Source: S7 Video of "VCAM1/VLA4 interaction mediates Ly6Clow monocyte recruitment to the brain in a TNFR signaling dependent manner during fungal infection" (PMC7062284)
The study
The authors infect mice through the tail vein with the fungus Cryptococcus neoformans, film monocytes (a type of white blood cell) in brain blood vessels of living, anaesthetised mice through an opening in the skull, and test which adhesion molecules and signals affect them.

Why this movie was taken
It is part of a set testing β2 integrins and their partner ICAM1, using knockout mice. This mouse lacks CD11a, an adhesion molecule carried by monocytes. It is filmed 24 h after infection with 20 million fungal cells. Monocytes were labelled by injecting Alexa Fluor 647 anti-CX3CR1 antibody 5 min before imaging. The caption says the vessel is a postcapillary venule; nothing in the frames is labelled. One greyscale panel, presumably the antibody channel; no vessel dye or fungal label is mentioned. 40x water-immersion lens. The printed clock runs from 0 to about 75 s over 16 frames, about 5 s apart if evenly spaced. No scale bar; venules chosen for the study were typically 30–70 µm wide.

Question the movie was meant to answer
How do labelled monocytes behave in a brain venule of an infected mouse without CD11a?

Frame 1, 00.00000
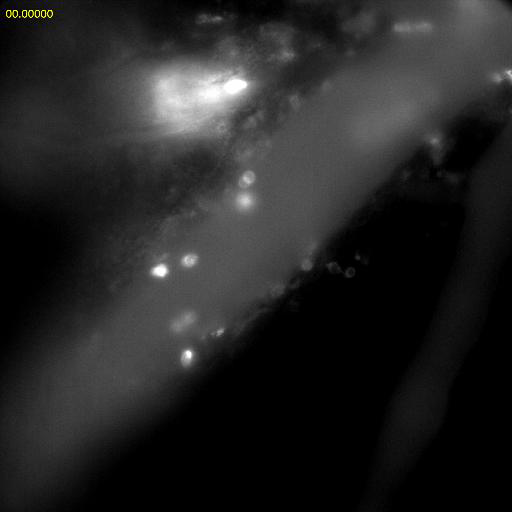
The system is a brain postcapillary venule in a fungus-infected mouse, where circulating monocytes can slow and attach to the endothelium. Normally, as known from other vascular beds, selectins or α4 integrins let leukocytes tether and roll. Chemokine signals then activate integrins for firm arrest and crawling. CD11a pairs with CD18 to form LFA-1, which binds endothelial ICAM1, and patrolling CX3CR1-high monocytes in other tissues need LFA-1 to crawl. This mouse lacks that receptor, so the movie asks whether monocytes can still engage the wall, and whether they hold, roll or detach.

At the start, about seven labelled cells, presumably monocytes, lie over or beside the broad venule, several near its margins, including two touching or overlapping. Some show bright rims, as expected for antibody bound to surface CX3CR1; blurred ones probably sit at another depth. The lumen's diffuse glow, and the fainter one in a neighbouring vessel, probably come from unbound antibody in plasma. Dim ring-shaped and irregular objects outside the lumen could be CX3CR1-positive tissue macrophages or autofluorescence. The compact, unstreaked cells suggest slow movement or attachment during the exposure, but a single frame cannot separate rolling from arrest, and fast-flowing cells could be missed.

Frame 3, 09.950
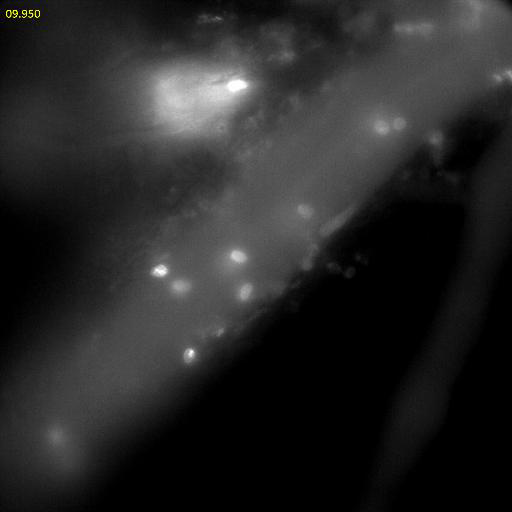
The monocyte population here separates into two wall-associated cells and many passing ones. The cell on one margin keeps its place for the full 10 s, which fits firm adhesion to endothelium, although a cell just outside the wall would look the same. The cell on the opposite margin has advanced about a quarter of a cell width along the wall, in two similar steps, toward a small stationary bright spot just ahead. Nearby tissue stayed still, so this looks like the start of slow crawling rather than tissue movement.

The other starting cells, including the touching pair, have left their places within 5 s, and a different set occupies the venule at each time point. This supports brief, weak contacts, probably rolling on selectin or α4-integrin bonds, since most cells still look compact; slow drift in plasma is also possible. One streak along the wall may be a cell travelling faster during the exposure. Positions 5 s apart cannot be linked into tracks, so speed and flow direction remain open.

If the two marginal cells are truly adherent, some attachment survives without CD11a, perhaps through α4 integrins or Mac-1. Whether losing CD11a reduces it needs a wild-type comparison.

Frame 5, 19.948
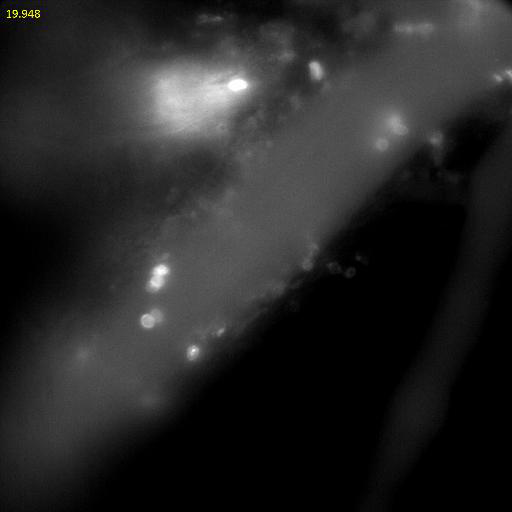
The two marginal monocytes are still at the wall after about 20 s while every clearly traceable mid-venule cell has been replaced, which strengthens the split between a small attached group and a fast-turnover majority. The attached cells differ: one stays put, whereas the other has now advanced about half a cell width along its margin. It moved at every time point and stayed the same distance from the vessel edge, so one cell crawling on the wall is likelier than replacement. It dims and blurs at about 15 s, then sharpens again; a focus shift explains this better than detachment.

Traffic is uneven: at about 15 s several cells occupy the middle stretch, but by 20 s it is empty, so those cells moved on within 5 s rather than arresting. A newcomer now touches the stationary held cell, with a pair just beyond it. Held leukocytes can capture others through L-selectin and PSGL-1, but this could be a chance overlap.

A bright cell has also appeared at or just outside the opposite end of that margin. Arrival within 5 s is too fast for crossing the wall, so it probably came by blood, perhaps in a small adjoining vessel.

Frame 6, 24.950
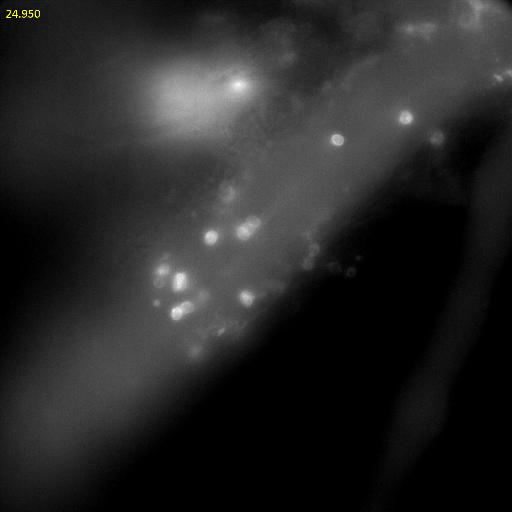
A new wave of monocytes has entered the venule, so traffic without CD11a continues to come in bursts. The middle stretch, empty 5 s ago, now holds a single cell, an overlapping pair and a fainter cell near the margin, with others farther along in both directions. Their compact outlines fit slow rolling or brief tethering, but these could also be cells caught drifting, and none has yet shown arrest. Overlaps could reflect cell–cell contact, uneven flow, or cells at different depths.

Both marginal cells are still present at 25 s but look softer, as does the bright object outside the venule, so a focus change explains their dimming better than detachment. One has stayed put; the other has now crept about three-quarters of a cell width along its wall since the start, at a fairly even pace, as an adherent, crawling monocyte would. The newcomer beside the stationary cell is now at most a faint ring, so its capture remains unproven. The bright cell at the far end of that margin has gone, which favours a blood-borne passer-by over a cell that had crossed the wall.

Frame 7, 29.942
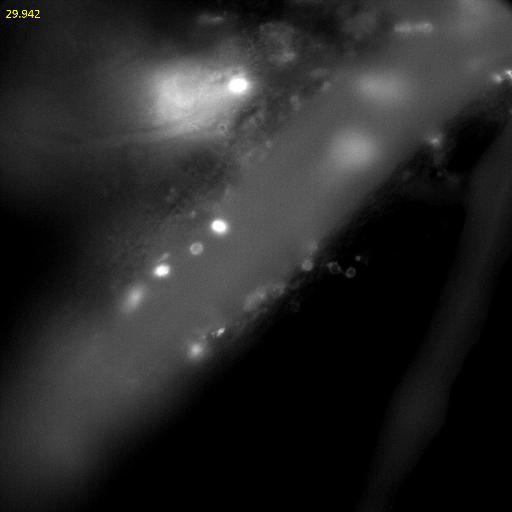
Monocytes turned over again while both marginal cells stayed at the wall at about 30 s. The focal plane shifted, bringing the venule's edges and these two cells back into sharper focus, so their softness at 25 s was not detachment. The crawling one now sits about four-fifths of a cell width beyond its starting place and moved only slightly in this interval, so it may be slowing. Most of the last wave has left, including the overlapping pair: if still attached they should remain as blurs, but that stretch shows only plasma glow.

In this plane, several monocytes line the other margin: the stationary held cell, a bright cell, a ring-shaped cell and a blurred, elongated one. The bright cell lies near a previous cell's place, so a short displacement or replacement is possible. Two broad blurs over the lumen are probably monocytes at another depth. Together this fits cells travelling along the wall. Earlier “mid-venule” cells may therefore have been on the near or far wall rather than in the central stream.

Without CD11a, wall contact probably persists but is mostly brief. One attached cell crawls slowly and another holds, but no newcomer has clearly arrested.

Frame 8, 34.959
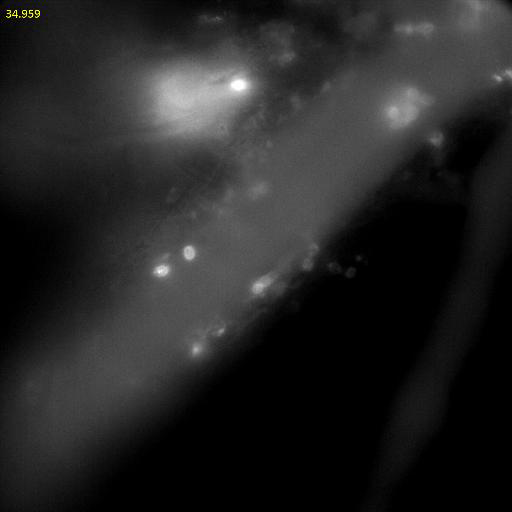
Monocytes kept turning over while both marginal cells stayed attached at about 35 s, consistent with a small stable group without CD11a. The crawling one barely advanced in the last 5 s, so it appears to be pausing. The bright wall cell, the elongated one beyond the stationary held cell and both broad blurs have left their places.

Beside the stationary cell, a bright-rimmed monocyte sits about two-thirds of a cell width along the wall from the earlier ring-shaped cell. If it is the same cell, it is moving far more slowly than the cells that vanish between frames, as slow rolling or crawling would allow. Its different brightness makes replacement by another passing cell equally possible.

On the opposite margin, a monocyte with a trailing extension now lies along the wall, about one cell width from a dim, elongated cell seen there 5 s earlier. It could be stretched by flow against adhesive bonds, two overlapping cells, or motion during exposure. Farther along, two or three cells overlap in a loose clump, perhaps through cell–cell contact, but different depths could also explain it. None has yet shown lasting arrest.

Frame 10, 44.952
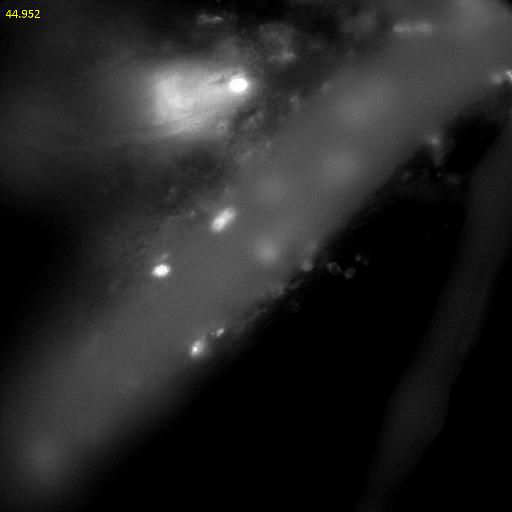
The venule keeps moving monocytes through in bursts, and contact with a held cell does not make a newcomer stay. At about 40 s, the held monocyte with the bright-rimmed neighbour became a larger, brighter shape while the neighbour's place emptied, so a second cell, perhaps that neighbour, probably overlapped it. By 45 s the held cell is alone again at its usual size. On the opposite margin, the cell that had crept almost one cell width along the wall by about 40 s is now nearly still, so an attached cell can crawl briefly and then pause.

A loose cluster of ring-shaped cells and a sharply outlined, elongated monocyte near the opposite margin also appeared at 40 s and were gone 5 s later. Its alignment with the vessel fits flow stretching a tethered cell, though motion during exposure could contribute. Another elongated cell, or an overlapping pair, now lies farther along the held cell's margin.

Several broad blurs over the lumen are probably monocytes at another depth, since the attached cells remain sharp. Brief interactions thus persist without CD11a, but no newcomer has clearly arrested.

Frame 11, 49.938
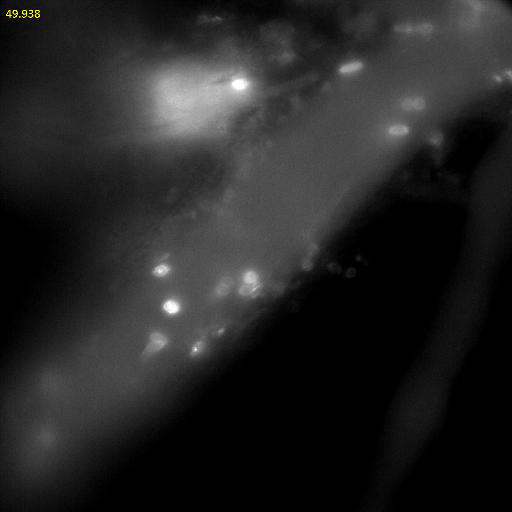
Another burst of monocytes has entered the venule while both marginal cells stay attached at about 50 s, the former crawler still paused, so steady attachment and rapid turnover coexist without CD11a. The elongated cell on the held cell's margin and the broad blurs over the middle lumen have left, emptying that stretch.

The newcomers gather in two groups. Between the attached cells lie a bright round monocyte and one with a tapered tail, while a tight clump and a fainter cell lie toward the opposite margin. The tail, roughly along the vessel, could be a membrane tether or a cell body stretched by shear, which would imply adhesive bonds, but motion during exposure could produce it too. The clump may be cell–cell contact or overlap in depth.

At the far end, several monocytes look elongated or paired obliquely to the wall. Fixed structures nearby and the attached cells keep their usual shapes, so a distorted image does not explain this. The cells were probably moving during capture along an oblique path, perhaps where another stream joins, so their shape is weak evidence of adhesion. No newcomer has yet shown arrest.

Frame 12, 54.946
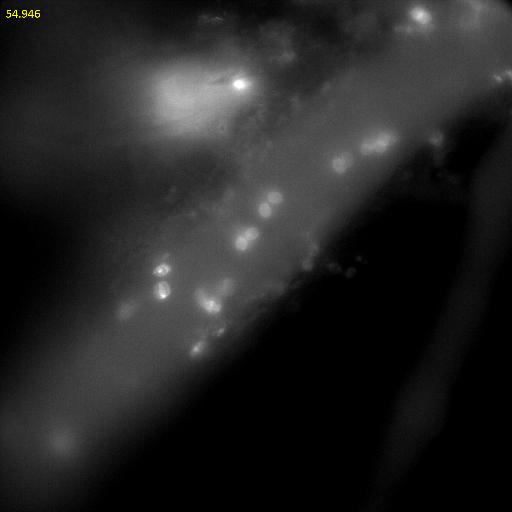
Monocytes are now strung along the mid-venule, which was empty 5 s ago, while both marginal cells remain attached without clear movement at about 55 s. The far-end cells, the tailed cell and the tight clump have left their places, so turnover without CD11a is still fast.

Several newcomers are doublets, with partners offset by about one cell width along the vessel axis and the fainter partner on the same side each time. They could be adherent cell pairs, but this repeated pattern better fits one moving cell recorded twice during image capture, since the attached cells stay single. Some pairs I earlier read as possible cell–cell contact may therefore be single cells in motion.

A bright-rimmed monocyte now sits beside one held cell, about one cell width from where the bright round cell was. The offset runs across the vessel rather than along it, so replacement is likelier than one cell rolling slowly downstream. Near the opposite margin, a faint cell lies almost where one lay before, so it may have paused; one interval cannot establish arrest. A brighter, irregular group beside it is new.

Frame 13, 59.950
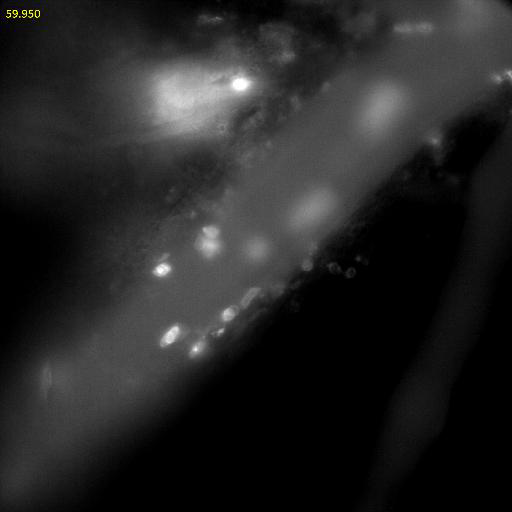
Monocyte turnover stayed fast, and none of the newcomers that might have been pausing became lasting arrests, while both marginal cells are still attached at about 60 s. The mid-venule doublets, the bright-rimmed neighbour of one held cell and the faint cell I suggested had paused have all left their places, so any adhesive bonds they made were brief.

New monocytes now lie along the opposite margin: a round cell, a fainter elongated one and, just inside the attached cell, a bright cell drawn out along the vessel. This fits rolling or tethering under shear, but motion during capture could also stretch them. A beaded streak near one end of the vessel lies steeply across its axis, so it does not fit simple smearing along the flow; its origin is unclear.

The margins are sharper, so the focus has shifted, and the broad blurs over the lumen are probably monocytes at another depth. Without CD11a, contact apparently continues, but new stable adhesion is not seen.

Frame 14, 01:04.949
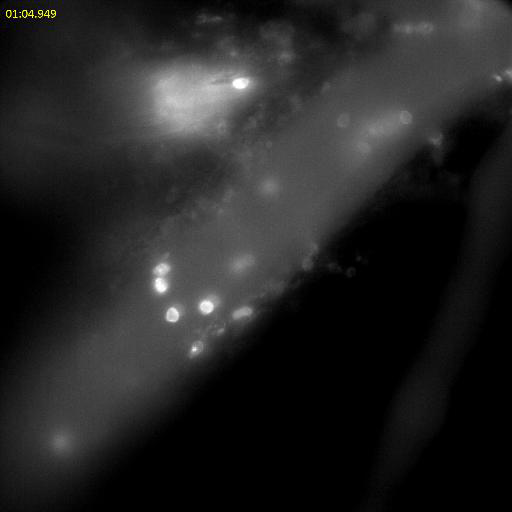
Monocyte turnover continued while both marginal cells stayed attached at about 65 s, neither now moving clearly, so the split between a small, stably attached group and a fast-exchanging majority persists without CD11a. The bright drawn-out cell, the mid-venule pair and the round cell on the opposite margin have left their places. An elongated monocyte now lies about one cell width from that round cell; slow movement with a change of shape is possible, but so is replacement.

One newcomer touches the held cell that earlier gained and lost neighbours. This could be capture through L-selectin and PSGL-1, but previous contacts there did not last. Two other bright monocytes lie between the attached cells, each with a faint copy offset along the vessel. The attached cells lack a matching copy, so the newcomers were probably moving slowly during capture, as in rolling or near-wall drift. Farther along, several ring-shaped cells have appeared, showing that supply continues, with no new arrest established.

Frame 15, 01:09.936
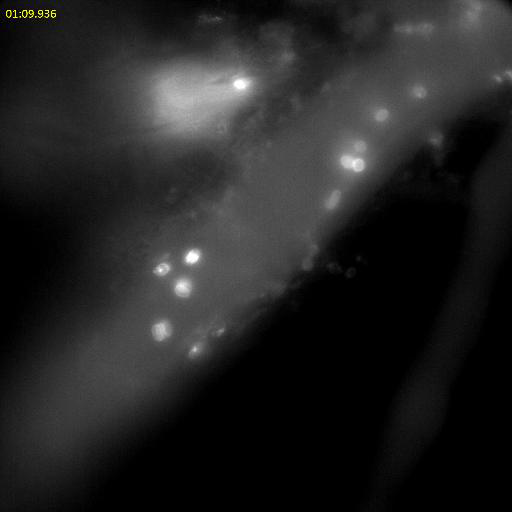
The newest monocyte contact with a held cell also failed to last, while both marginal cells remain attached at about 70 s. With its neighbour gone, that held cell again stands alone, so a stationary partner did not produce stable capture here. The elongated cell by the opposite margin has also left.

Three bright monocytes now occupy the stretch around the attached cells. One lies about one and a half cell widths along the vessel from an earlier cell that had a faint copy; it may be that cell rolling slowly, but replacement is equally possible.

Farther along, another burst forms a loose string near the opposite margin. Two touching monocytes there are offset across the vessel axis and differ in appearance, so they are more likely two cells than one recorded twice, although overlap in depth could mimic contact. The middle stretch between the groups is empty, so delivery without CD11a remains uneven, and no newcomer has clearly arrested.

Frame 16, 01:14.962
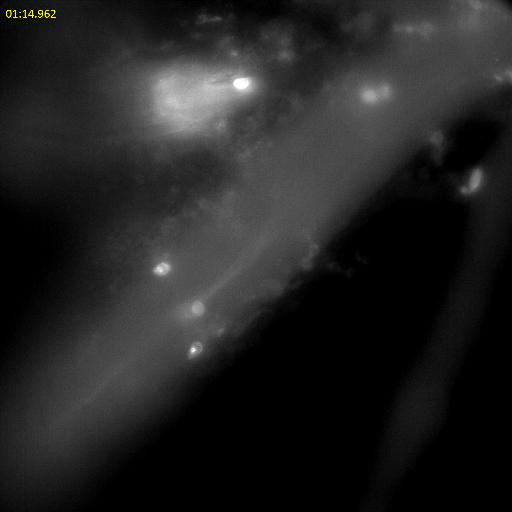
In this last frame, monocytes appear to move at very different speeds in the CD11a-deficient venule. A new round cell lies between the two attached cells, at the end of a faint streak several cell widths long that follows the vessel, with a fainter streak roughly in line beyond it. The streaks are probably one or more free-flowing cells smeared during exposure; a membrane tether is less likely at that length. Beside them, compact monocytes must be moving much more slowly, which favours rolling or tethering at the wall over drift in the stream, though slow near-wall flow remains possible.

The three bright cells and the loose string have gone, leaving only this cell and a blurred pair farther along. An elongated monocyte has appeared in or beside the narrow neighbouring vessel, probably delivered by blood.

Both marginal cells are still attached at about 75 s. One stayed within a fraction of its width throughout; the other crept almost one cell width along its wall in the first 40 s, then stopped, with at most a small slip back or shape change since. Attachment and short crawling thus probably survive in a few cells without CD11a, but no newcomer clearly arrested.

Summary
In this brain venule, circulating monocytes probably meet the endothelium through brief, weak bonds, while very few remain attached. Selectins and α4 integrins support such bonds in other vascular beds; this movie does not identify the molecules. From 0 to 75 s, apart from two cells at the margins, none of about 80 cell sightings in the venule was matched within a third of a cell width 5 s later. Supply looked uneven: the middle stretch was empty at 20 s, refilled at 25 s, empty at 50 s and refilled at 55 s. Focus also shifted, so some apparent gaps may be cells out of plane. At 75 s, a streak several cell widths long contrasts with a compact cell, suggesting that slow and fast-flowing monocytes coexist.

The two marginal cells behaved differently. One held its place for 75 s. The other moved in small, fairly even steps parallel to the wall, almost one cell width in 40 s, then paused. Nearby tissue stayed still and the cell was seen at every intermediate position, so a slow crawl by one cell is much likelier than replacement.

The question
Without CD11a, most labelled monocytes passed through or interacted briefly, and few stayed. Two stayed at the wall for 75 s, one stationary and one crawling and then pausing, so some adhesion probably survives, perhaps through α4 integrins or Mac-1, if these cells are inside the lumen. No newcomer clearly arrested.

The companion wild-type movie, with the same antibody and infection, looks very different: many cells line the venule walls, and about 90% of labelled spots, including some outside the venule, keep their places from one frame to the next. This suggests that CD11a normally helps monocytes stay attached. It compares one movie of each kind, with different vessels, so it does not measure the effect. Five-second gaps also prevent tracking of rolling.

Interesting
1. A monocyte crawling without LFA-1 is notable, because blocking LFA-1 abolishes patrolling in other venules (PMC5742122). If this venule is 30–70 µm wide, the cell moved at roughly 5–12 µm/min, overlapping the 9–17 µm/min listed for venules elsewhere (PMC5742122). Infection may let Mac-1 or α4 integrins take over. I am confident of the movement, less so that the cell is luminal. A vessel dye, longer filming and blocking VLA-4 or Mac-1 would test this; a companion movie's caption reports that anti-VLA-4 clears monocytes from infected brain vessels with CD11a intact.

2. Many passing cells appear as doublets about one cell width apart along the vessel, usually with the fainter partner on the same side, while attached cells stay single. They are probably single cells moving the same way during capture rather than pairs. My confidence is moderate. Faster single-exposure imaging would show whether they roll at the wall and in which direction.

3. Monocytes repeatedly appeared beside the stationary cell, including at 20, 40, 55 and 65 s, without staying. Adherent cells may therefore be poor docking sites here, or the contacts may be overlaps in depth. My confidence is low. Fast volumetric imaging with and without PSGL-1 or L-selectin blockade, in wild-type and CD11a-deficient mice, would measure contact duration.

